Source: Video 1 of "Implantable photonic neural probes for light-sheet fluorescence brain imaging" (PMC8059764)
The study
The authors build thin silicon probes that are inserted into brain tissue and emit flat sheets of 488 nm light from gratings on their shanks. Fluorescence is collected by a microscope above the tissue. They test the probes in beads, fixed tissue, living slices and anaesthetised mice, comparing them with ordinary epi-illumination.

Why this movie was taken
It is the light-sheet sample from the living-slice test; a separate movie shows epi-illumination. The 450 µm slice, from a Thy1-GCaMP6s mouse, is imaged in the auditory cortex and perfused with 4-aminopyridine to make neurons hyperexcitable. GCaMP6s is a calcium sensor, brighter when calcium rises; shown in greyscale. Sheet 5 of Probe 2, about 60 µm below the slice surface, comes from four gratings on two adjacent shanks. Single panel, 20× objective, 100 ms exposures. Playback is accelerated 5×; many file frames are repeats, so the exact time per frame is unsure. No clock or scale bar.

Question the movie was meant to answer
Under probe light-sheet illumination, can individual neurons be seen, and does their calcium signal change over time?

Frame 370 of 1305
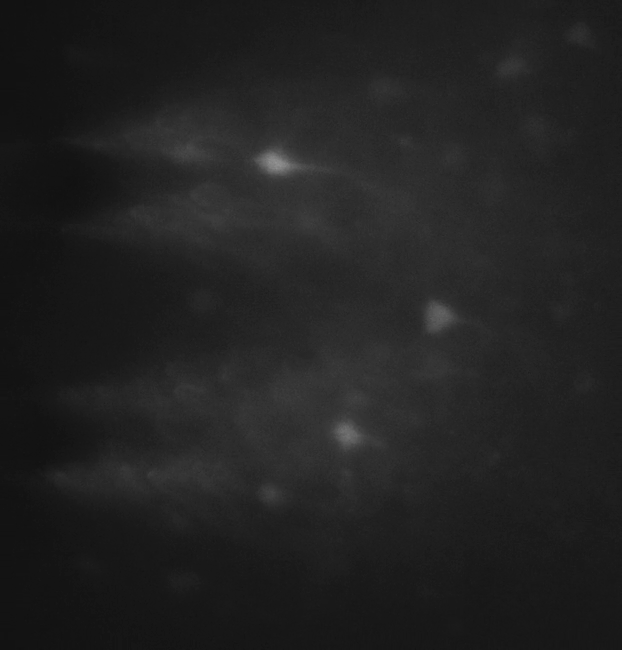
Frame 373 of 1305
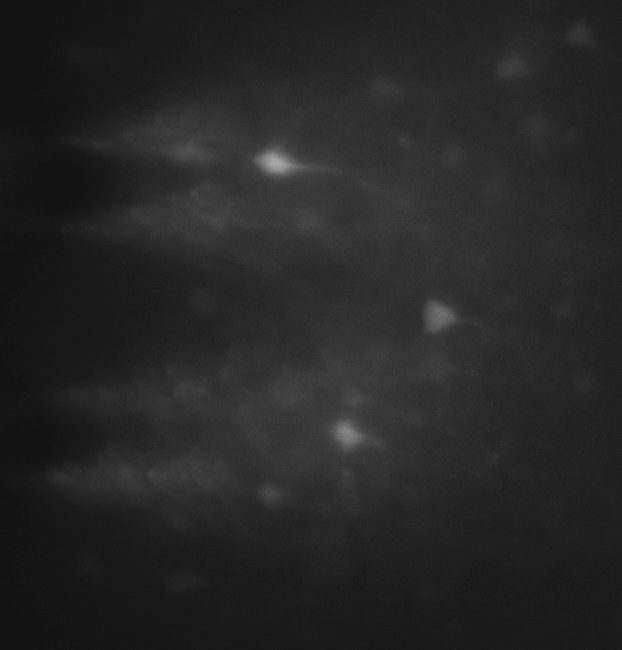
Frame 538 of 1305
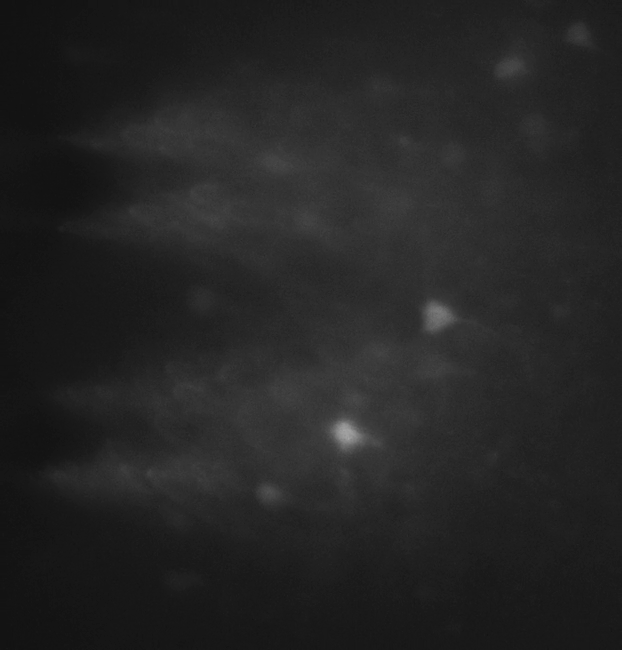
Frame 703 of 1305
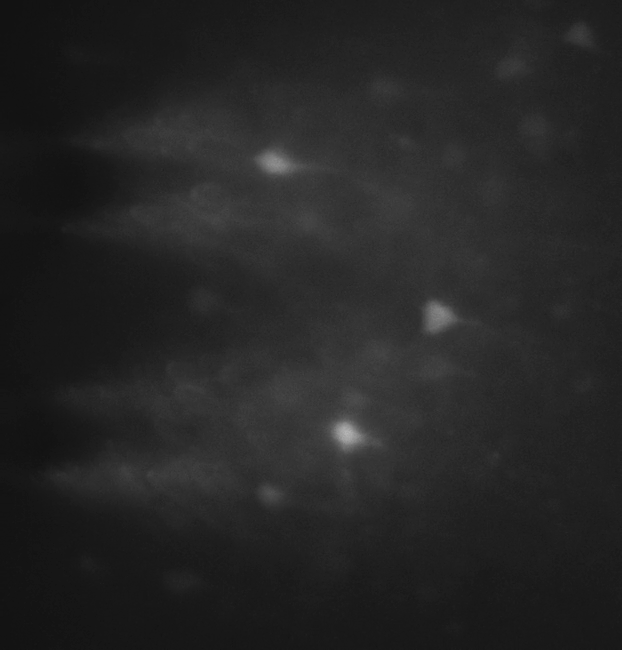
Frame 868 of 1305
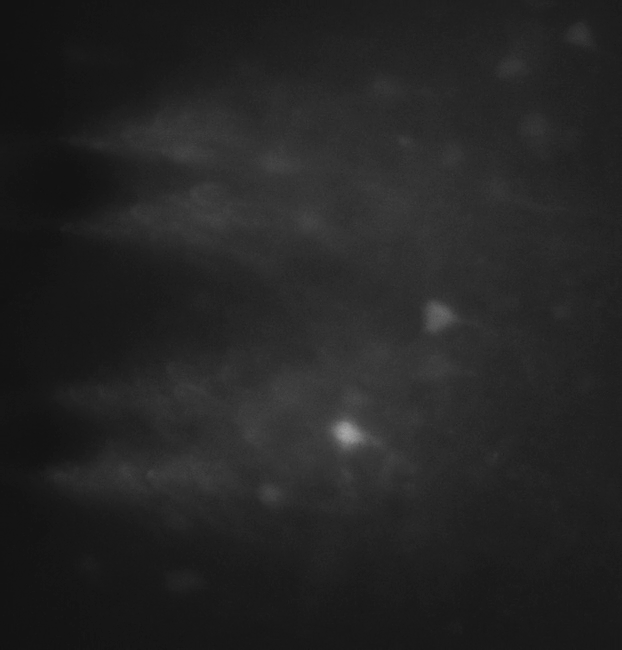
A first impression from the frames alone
At every observed onset the apical process lights before the soma. Seen: at 596, 893 and 1042 a long stretch of the process is traceable while the soma is still dim, and at 335 both are lit. My notes put the process's half-peak several file frames ahead of the soma in all four onsets. Established: a thin dendrite has much membrane for its volume, and GCaMP6s is slower in the soma than in dendrites of other cortical pyramidal cells (PMC6974354), so back-propagating spikes alone could give this order. Inference: a local dendritic event or distal synaptic drive could instead start each episode. The background mentions only somatic visibility, so repeated resolvable dendritic timing under the probe sheet goes beyond it.

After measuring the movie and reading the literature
Dendrite brightens faster than its cell body
In one hyperexcitable neuron, calcium in the thin process reached half of its rise before the cell body in all seven switch-ons that could be timed, but it did not consistently start first, which fits a cell body that fills and empties more slowly.

The claim as titled does not hold. A process that lights before its soma at every onset should be detected first every time; it was first in 2 of 4 light-sheet onsets and in 0 of 3 onsets of the same neuron under epi-illumination. The tests that would settle the origin of each episode, namely fast imaging, somatic patch recording and glutamate blockers, cannot be run on this file.

What is real is a difference in speed. The upper neuron in this 4-aminopyridine slice switches between a nearly dark state and long bright plateaus. In 7 of 7 switch-ons (4 light-sheet, 3 epi) the process reached half of its rise before the soma, by about 4 to 9 file frames, roughly 0.4-0.9 s on a time scale inferred from the figures. Near segments of the process also fell before the soma in 5 of 5 episodes; a farther segment did so in 4 of 5.

One of my own measurements first supported the reader: it put the soma one kept step late in 4 of 4 onsets. Its background ring lay on the soma. With background taken clear of the soma, two onsets tied and two kept the process one step ahead. A simulation with a common start and measured noise gives such an apparent lead in 37% of onsets, so 2 of 4 is unremarkable.

A slow filter with no delay, applied to the process trace, reproduced the somatic rise best in 12 of 12 light-sheet fits. Epi fits were mixed: no delay best in 4 of 9, process slightly later in 4, soma later in 1. The filter is therefore approximate, but the fits give little support to a late-starting soma.

I conclude that, in this one neuron, soma and process start together within the sampling and the soma follows more slowly (about 85%). Why it is slower is untested here; large volume, buffering and a nucleus are the published reasons. A second neuron in the epi movie agrees weakly and its onsets were not timed.

The order is already in print: GCaMP6s rises and decays more slowly in soma than in dendrites of layer 5 cells (PMC6974354), and stimulated cultured hippocampal neurons show dendrite first, nucleus last (PMC9795003). Figs. 7, 11, 12 and 15 and the supplement's analysis notes show this cell as one trace at most, with no process-soma timing.

A dendritic start is not excluded, because the half-rise lead grows with distance and millisecond delays are invisible at 100 ms exposures. I give it 5%. The finding is ordinary and scores low.

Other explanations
1. A distal dendritic event or synaptic drive starts each episode (about 8%). For: half-rise lead grows with distance; process detected first in 2 of 4 light-sheet onsets. Against: 0 of 3 in epi; 12 of 12 light-sheet fits prefer zero delay; somatic haze in proximal pixels predicts the same gradient. The decisive tests (fast imaging, somatic patch, glutamate blockers) cannot be run here; a millisecond delay is invisible.
2. Sensor saturation in the dendrite makes it look early (about 4%, may contribute). Against: near process segments are already falling while the soma is high, 5 of 5 episodes. Not tested directly.
3. Haze, drift or display scaling (about 2%). Haze would slow the process; drift under 1.5 px; no clipping; repeats in epi.
4. Overlying second neuron (about 1%). A blurred body lies near the distal end, but the order holds in segments nearer the soma.

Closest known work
Nearest: PMC6974354 (opened by passages): GCaMP6s in layer 5 soma, trunk and tuft; states rise and decay are slower in soma than in dendrites. Same sensor, same order; differs in being in vivo two-photon in visual cortex.
PMC9795003 (opened by passages): cultured hippocampal pyramidal-like neurons, Fura-2; signals appear first in dendrites, then sub-membrane, central and nuclear zones. Same order; differs in dye, culture and evoked depolarisation.
PMC6664352 (opened by passages): review; larger somatic volume should lengthen decay.
PMC11452489 (opened by passages): calcium transients often reflect AP-plateaus that reach dendrites; no timing order.
PMC4107854 (opening of abstract only): dendritic calcium depends on surface-to-volume ratio.
Left as new: only the setting, one auditory-cortex neuron in a 4-AP slice under a probe light sheet.

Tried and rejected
First soma measure with a flank on the soma itself: it made the soma look one step late in 4 of 4 and was replaced in a check. Half-rise numbers in checks still use that narrower flank; raw soma in a check shows the same order (0.32 vs 0.65-0.95 of final at step 1). Exponential start times put the soma 0-3 frames late, biased by forcing a sharp start on a filtered rise. Neuron 1's process too dim. Lower bright and triangular cells lack dark-to-bright onsets. Search for dendrite-first calcium in 4-AP slices found no direct match.

